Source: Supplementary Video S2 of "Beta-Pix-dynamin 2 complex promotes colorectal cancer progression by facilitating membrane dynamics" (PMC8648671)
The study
The authors lower or raise the level of βPix, a guanine nucleotide exchange factor for the small GTPases Rac1 and Cdc42, in human colorectal cancer cell lines, and test its role in cell migration, membrane dynamics and invasion.

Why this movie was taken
It follows focal adhesions near the cell edge in live SW480 cells on Matrigel-coated glass. Top row: control cells (shMock). Bottom row: cells carrying a βPix shRNA (shβPix #2). Left half: serum starved; right half: treated with EGF (100 ng/ml in the methods). Each condition has two panels: a grey transmitted-light view (type not stated) and a fluorescence view, taken to be paxillin-GFP, which marks focal adhesions as bright spots or streaks. Widefield microscope, 60x oil lens; one image every 2 min for about 1 h; each panel has a clock (h:min:s). Scale bars are probably 10 µm, as in the matching figure.

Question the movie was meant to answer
How do focal adhesions and the cell edge behave over an hour with and without EGF, and does lowering βPix make any difference?

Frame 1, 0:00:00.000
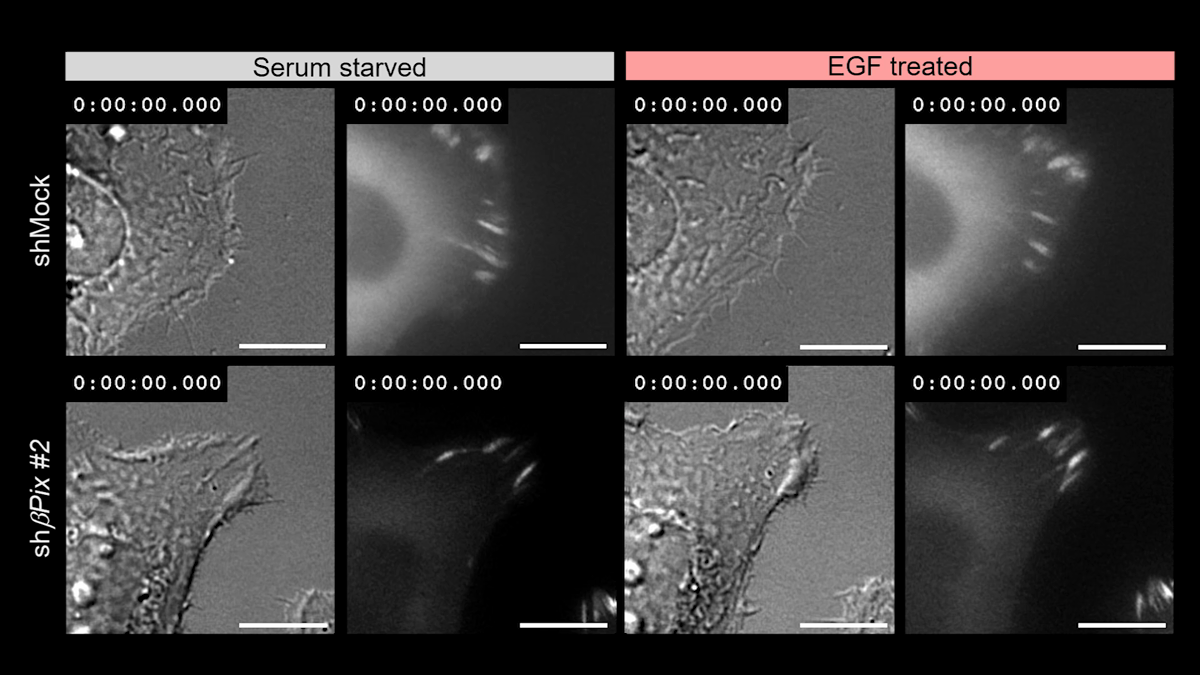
Each SW480 cell holds the Matrigel through focal adhesions, where integrins bind matrix outside and, through paxillin, talin and vinculin, connect to actin inside. Paxillin is also a docking site: in other cells it binds GIT proteins, which bring in βPix, which loads Rac1 and Cdc42 with GTP. Those GTPases drive branched actin and protrusion, and help young adhesions turn over rather than mature under myosin tension. EGF normally feeds this circuit through its receptor, so the experiment asks whether the edge and its adhesions still respond when βPix is scarce.

At the start, both cells are already anchored by mature-looking adhesions: paxillin-GFP forms streaks a few micrometres long near the edge, mostly pointing outward as if aligned with actin pulling on them. The control edge is broad and bears thin spikes, either filopodia or retraction fibres. The knockdown cell gathers its adhesions at a corner between inward-curved sides, a shape that suggests tension between anchor points; a faint paxillin line joins two adhesions along one side. Unbound paxillin fills the cytoplasm and is sparse in the nucleus; its higher level in the control may only reflect expression or display. Matching nuclei and outlines suggest each row shows one cell, filmed starved and then with EGF. Turnover cannot be judged yet.

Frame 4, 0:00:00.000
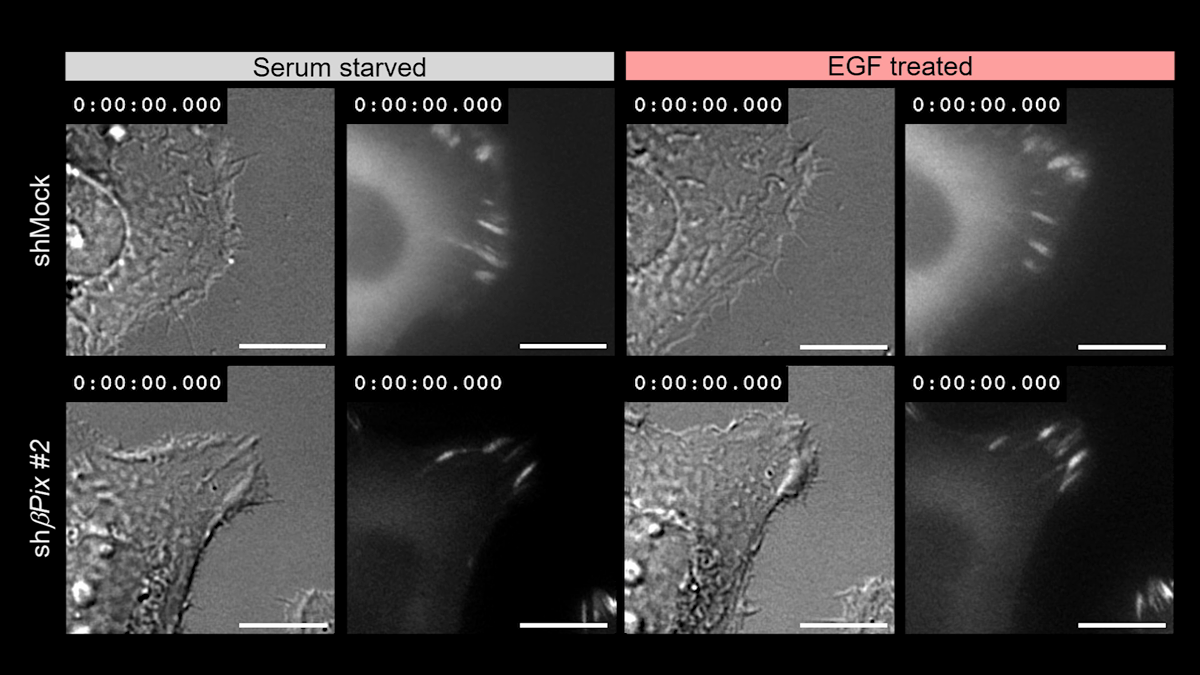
The cells have not visibly moved on: all clocks still read zero, and every adhesion, spike and edge contour is where it was. This is the same time point held on screen, so the unchanged paxillin streaks are no evidence that the adhesions are stable.

The two starting states do differ within each row. If each row is one cell filmed starved and then with EGF, both cells had already remodelled some adhesions before the second recording began. The control cell's adhesions are now clustered at its upper corner, which reaches further out. The knockdown cell no longer shows the paxillin line along its upper side and has several short, roughly parallel streaks at the corner, beside a thickened margin that may be a ruffle or fold. That could be an early EGF response or simply turnover between recordings; the time between them is not given, so βPix dependence cannot be judged from it.

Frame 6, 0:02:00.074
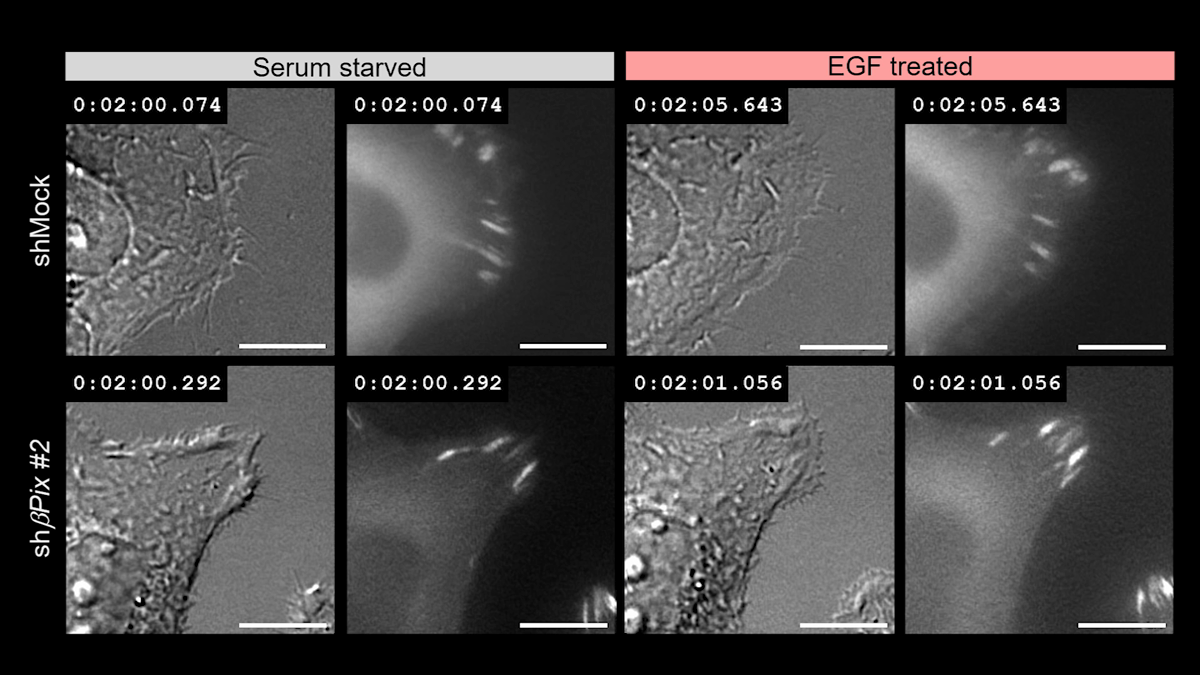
Over these two minutes the membrane remodels faster than the adhesions beneath it. In all four recordings the main paxillin streaks keep their positions and orientation, so the integrin clusters still hold the same matrix sites. That fits other cells, where mature adhesions usually last many minutes, although individual paxillin molecules can exchange within them much sooner.

The actin-driven edge is less settled. The starved control cell shows new ridges just behind its margin, probably small ruffles, and its spikes have rearranged. With EGF, the control's spiky corner now looks more like a smooth fan and reaches almost 1 µm further. The two knockdown recordings differ: with EGF the thickened corner has flattened, which favours a transient ruffle, while in the starved cell the corner fold stays raised and breaks into lumps. Ruffle-like membrane is therefore present with and without EGF, and some membrane motion persists with less βPix. The brighter paxillin signal in both knockdown recordings is not recruitment, because the cell-free background rose too.

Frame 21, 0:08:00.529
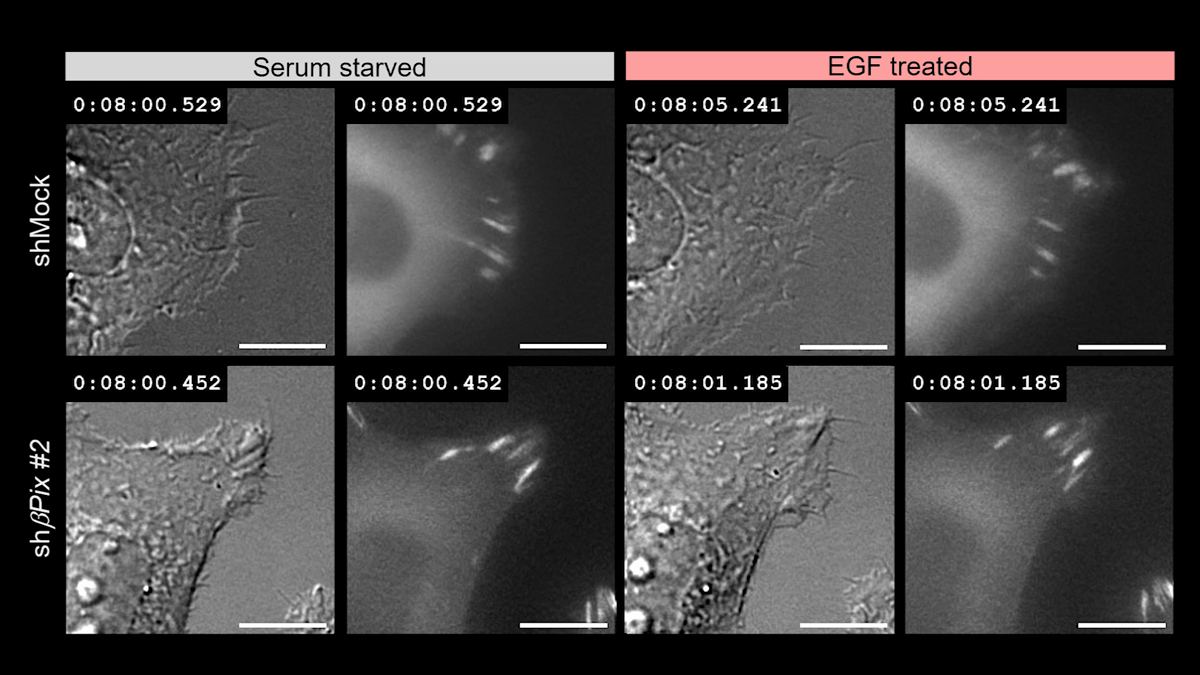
Adhesion assembly now begins to follow protrusion, most clearly in the EGF-treated control cell. Its upper corner has pushed outward by 1-2 µm, and faint paxillin now lies beyond the older cluster, so integrins are probably engaging fresh matrix under the new membrane. The older streaks below hold their places on the matrix. In the starved control, spikes rearrange while adhesions barely change.

The knockdown cell's edge is also active. Starved, its corner raised thick ruffles by about six minutes, which had settled into folds by eight. A weak streak there became clearer and lengthened by perhaps 1 µm, while the paxillin link along the upper side persists. With EGF, the corner fanned out at about four minutes and drew back by six. It then carried a thin spike of about 6-7 µm whose tip lay some 3 µm outside the fan's former edge; a retraction fibre could not reach there, so this was probably a filopodium. By eight minutes a small lobe had formed on the inward-curved side, and the main adhesions stayed put.

So reduced βPix has not abolished protrusion or adhesion growth; residual βPix or other Rac activators could sustain them. One cell per condition cannot yet show a difference.

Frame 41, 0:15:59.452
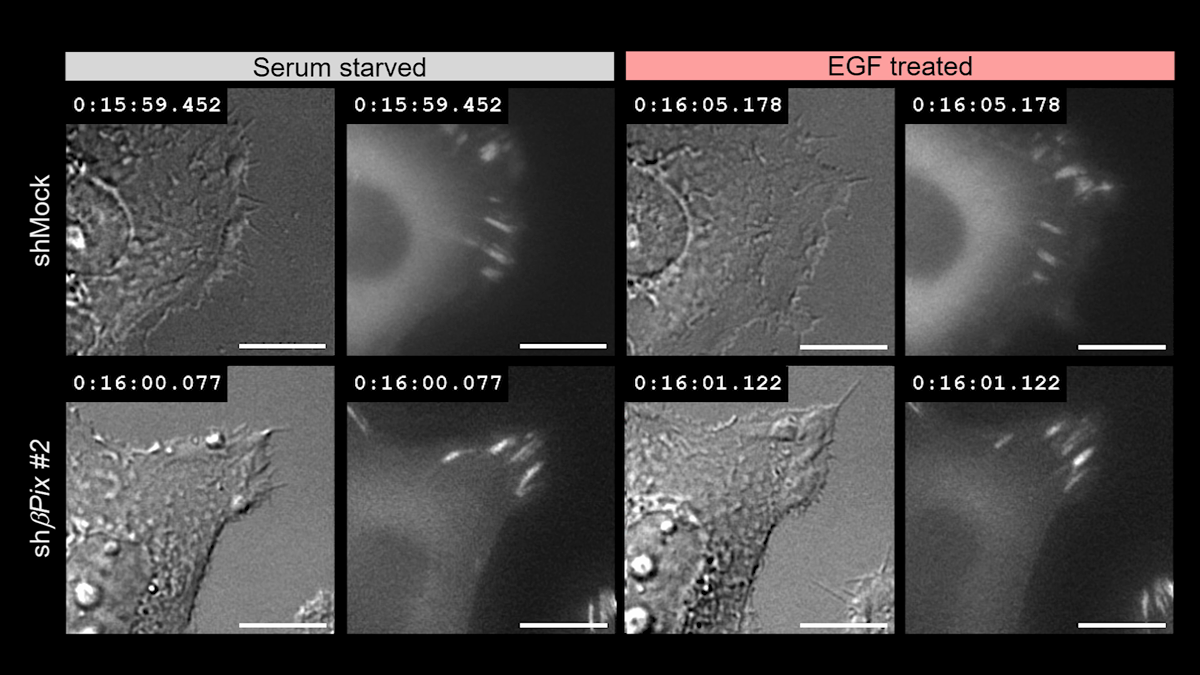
The EGF-treated control cell is turning edge activity into net advance. Its flank below the upper corner spreads outward as a thin, broad sheet, as expected if branched actin pushes a lamellipodium. Integrins probably engage matrix beneath it: the upper paxillin cluster gains a brighter outer end, and by sixteen minutes a faint patch lies near the lower advancing edge, too diffuse to call a mature adhesion. The inner streaks remain but are now well behind the margin. In the starved control, ruffles and spikes come and go around largely fixed adhesions.

The knockdown cell remains busy in both conditions, but ruffling brings little net advance, and its main adhesions hold. With EGF, its corner ruffles strongly by fourteen minutes; two minutes later it bears a spike of about 5 µm beyond the previous margin, favouring a filopodium over a retraction fibre. The contrast would fit βPix coupling EGF to sustained, adhesion-backed protrusion, but different starting shapes could also explain it.

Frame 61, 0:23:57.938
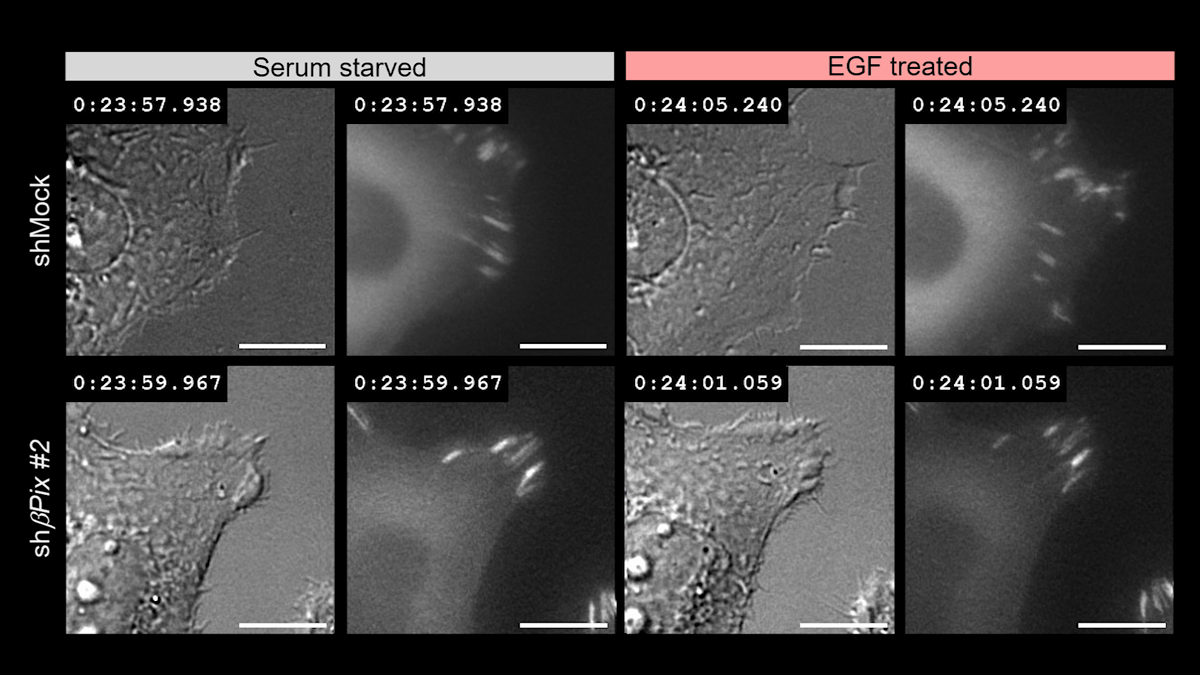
The EGF-treated control cell is now consolidating its advance by anchoring the new sheet. Paxillin beneath the lower flank, still diffuse at about eighteen minutes, gathers into a narrow, bent streak by twenty and sharpens by twenty-four. This supports the earlier reading of new integrin attachment; myosin-generated tension probably drives the compaction. At the upper corner, small paxillin spots appear farther out than before as the margin creeps forward by a micrometre or two. That margin is now scalloped, perhaps because membrane pulls back between anchored points. The older inner streaks persist, so new adhesions are being added faster than old ones are removed.

The starved control also starts to add anchorage, on a smaller scale. Beside changing ruffles and spikes, a weak paxillin spot gathers by about twenty to twenty-four minutes roughly 4 µm outside the main adhesion of its upper corner, while the older streaks keep their places. New attachment therefore does not need added EGF. The knockdown cell changes its ruffles and spikes over the same adhesion sites in both conditions. With EGF, its long spike collapses by eighteen minutes while others sprout below, but no new adhesion persists beneath this activity. Protrusion without new anchorage fits weakened βPix coupling, though one cell cannot establish it.

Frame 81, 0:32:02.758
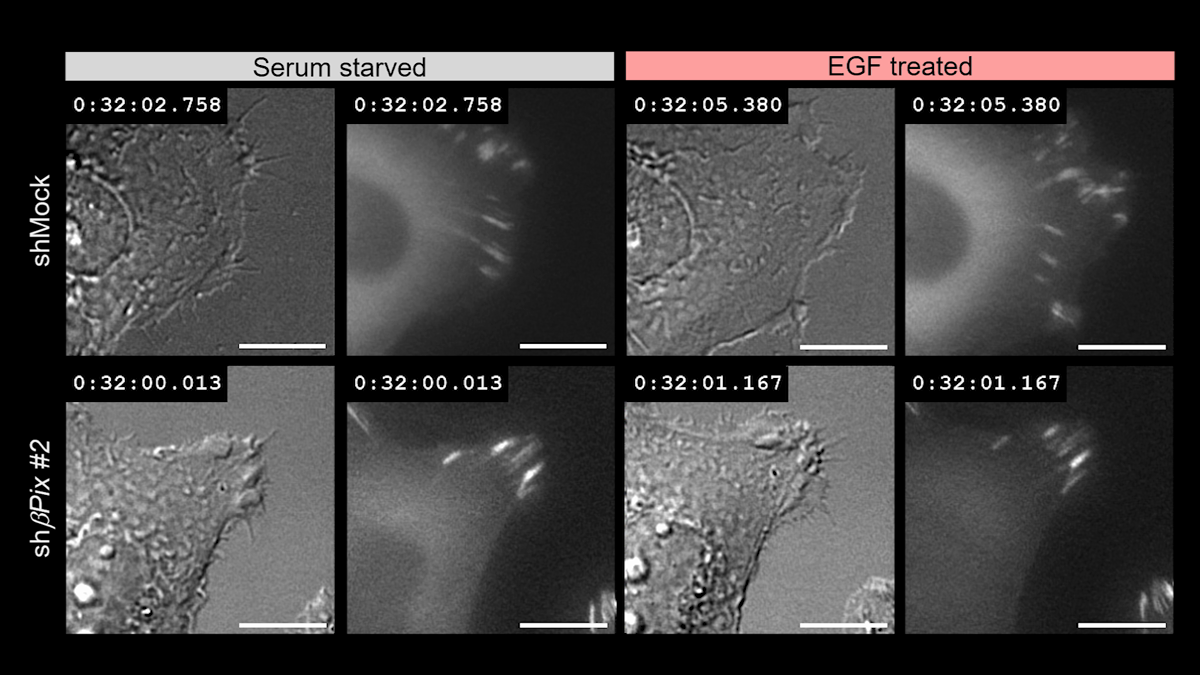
The EGF-treated control cell is now reinforcing its new front more than extending it. The scallops fill in, and by thirty-two minutes the margin runs almost straight between the upper tip and a corner at the lower flank. Both ends sit beside growing paxillin: the tip's scattered spots join into a clearer streak, and the bent lower streak thickens into a broader, stranded patch with about twice its earlier signal. An edge strung between strong anchors suggests that actin and myosin tension now balances protrusion, though continued filling by lamellipodia could also straighten it. The inner streaks look shorter but persist, so disassembly is at most slow.

The starved control reinforces its own new site too: the outer spot at its upper corner roughly doubles in strength while spikes and ruffles rearrange and the older streaks slowly dim in place. In the EGF-treated knockdown, ruffling shifts along the corner every couple of minutes and ends in a fringe of short spikes. Its adhesions keep their sites but not their balance: the streak at the top of the corner, which began as bright as the brightest one, now has only about half its signal. What remains missing is a new anchored sheet beyond the existing cluster.

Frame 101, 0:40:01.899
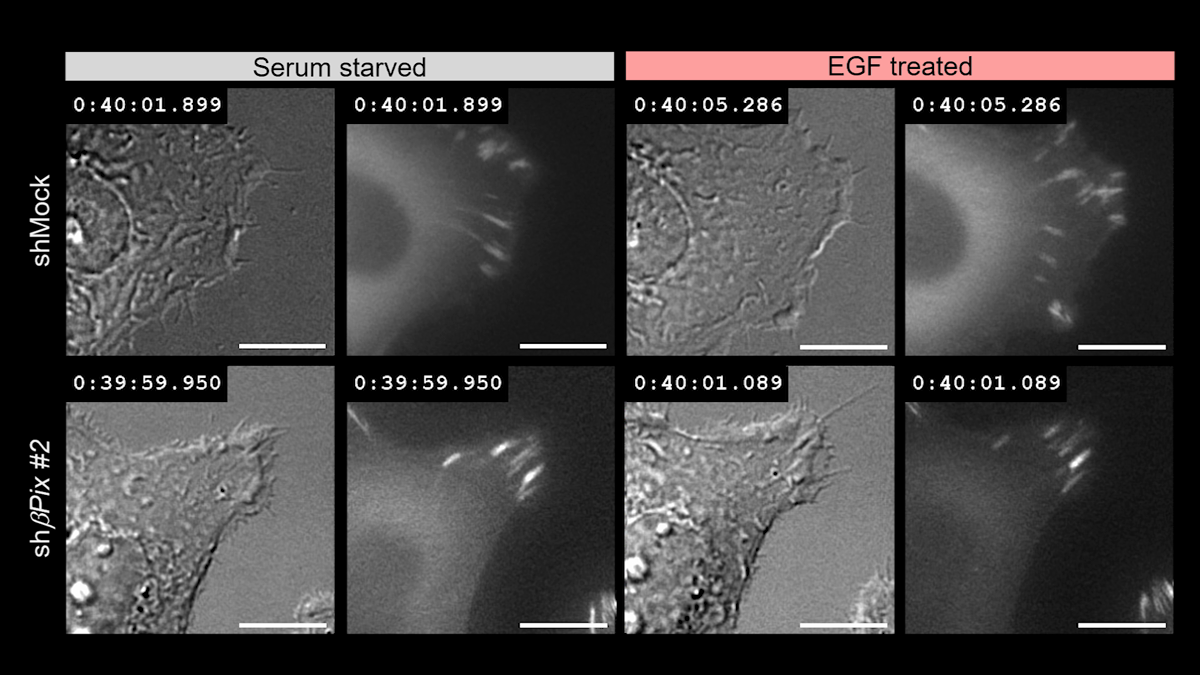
The EGF-treated control cell now holds its new ground while its margin fluctuates: protrusion and retraction are close to balanced. The lower flank fills outward by thirty-four minutes, then thickens and bows inward by thirty-six, probably a lamellipodium folding back as a ruffle. By forty, a raised ridge borders a shallow inward curve. Anchoring still continues at the upper tip, where a further short paxillin streak strengthens between about thirty-two and thirty-six minutes, while the existing patches there and at the lower corner stay in place. The lower inner streaks look fainter, suggesting slow disassembly behind the front.

The starved control extends its outer corner patch outward by about a micrometre as spikes and ruffles rearrange. In the starved knockdown, the long-lived adhesions hold their sites, while the thin paxillin link along the upper side has become hard to see. If that link followed an actin bundle, paxillin has been leaving it. With EGF, the knockdown's flank thickens briefly, then a spike at its corner grows from about 3 to about 8 µm in two minutes. Its reach beyond the margin favours a filopodium, so reduced βPix still permits rapid protrusion, but no new adhesion persists out there, and the streak at the top of the corner keeps losing paxillin relative to the brightest one.

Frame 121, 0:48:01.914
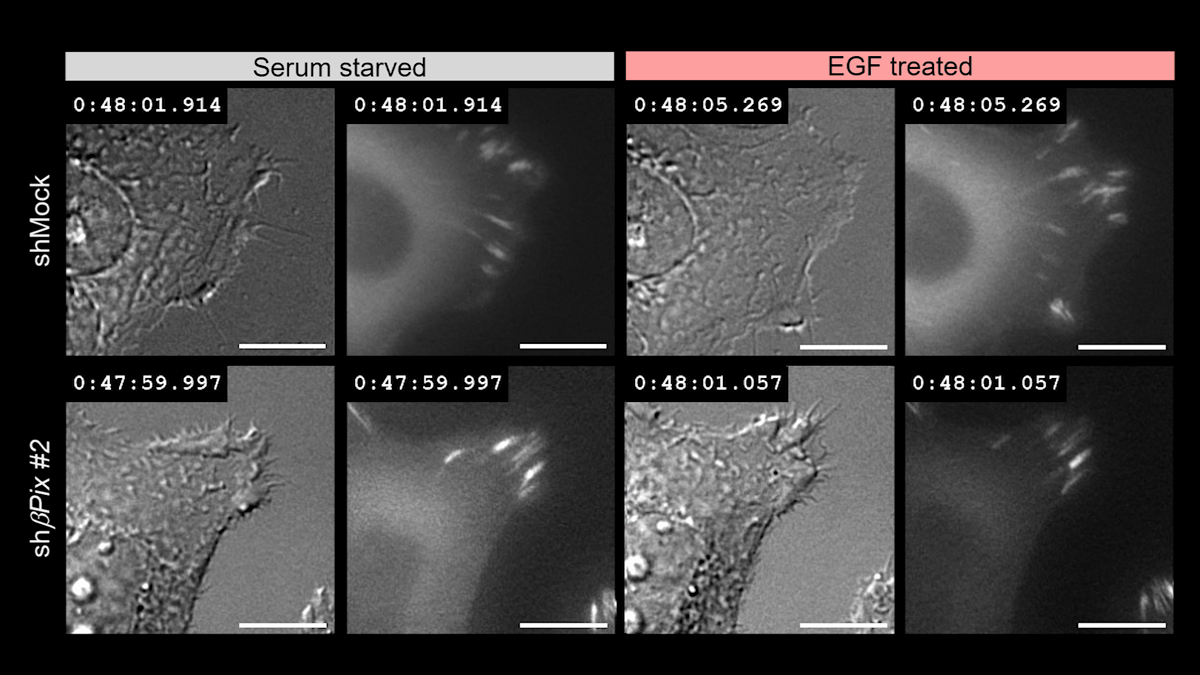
The cells now show two timescales: actin rebuilds the membrane within minutes, while integrin anchors turn over over tens of minutes. In the EGF-treated control cell, the lower flank refills to a nearly straight edge by forty-six minutes, then curves inward slightly by forty-eight, with a small ruffle at the lower corner. Paxillin at the upper tip and that corner stays put, so the front holds its ground without a new advance. The inner streaks continue to fade while the front patches keep their strength; one of the lower ones loses about half its remaining paxillin in these eight minutes, which strengthens the case for disassembly behind the front.

The starved knockdown cell sends out a spike of about 6 µm by forty-six minutes and loses it by forty-eight, while its main adhesions barely change. Such spikes, probably filopodia, therefore need neither EGF nor full βPix, although residual protein may contribute. With EGF, the knockdown's corner ruffles, rounds and turns spiky again over the same adhesion sites, but the streak at the top of the corner is now down to about a quarter of the brightest. The starved control swaps spikes and ruffles too, and its outer corner patch is at its strongest as the margin there moves out by about a micrometre. Edge activity is thus common to all four recordings; the control gains new anchored ground in both conditions, over a wider front with EGF.

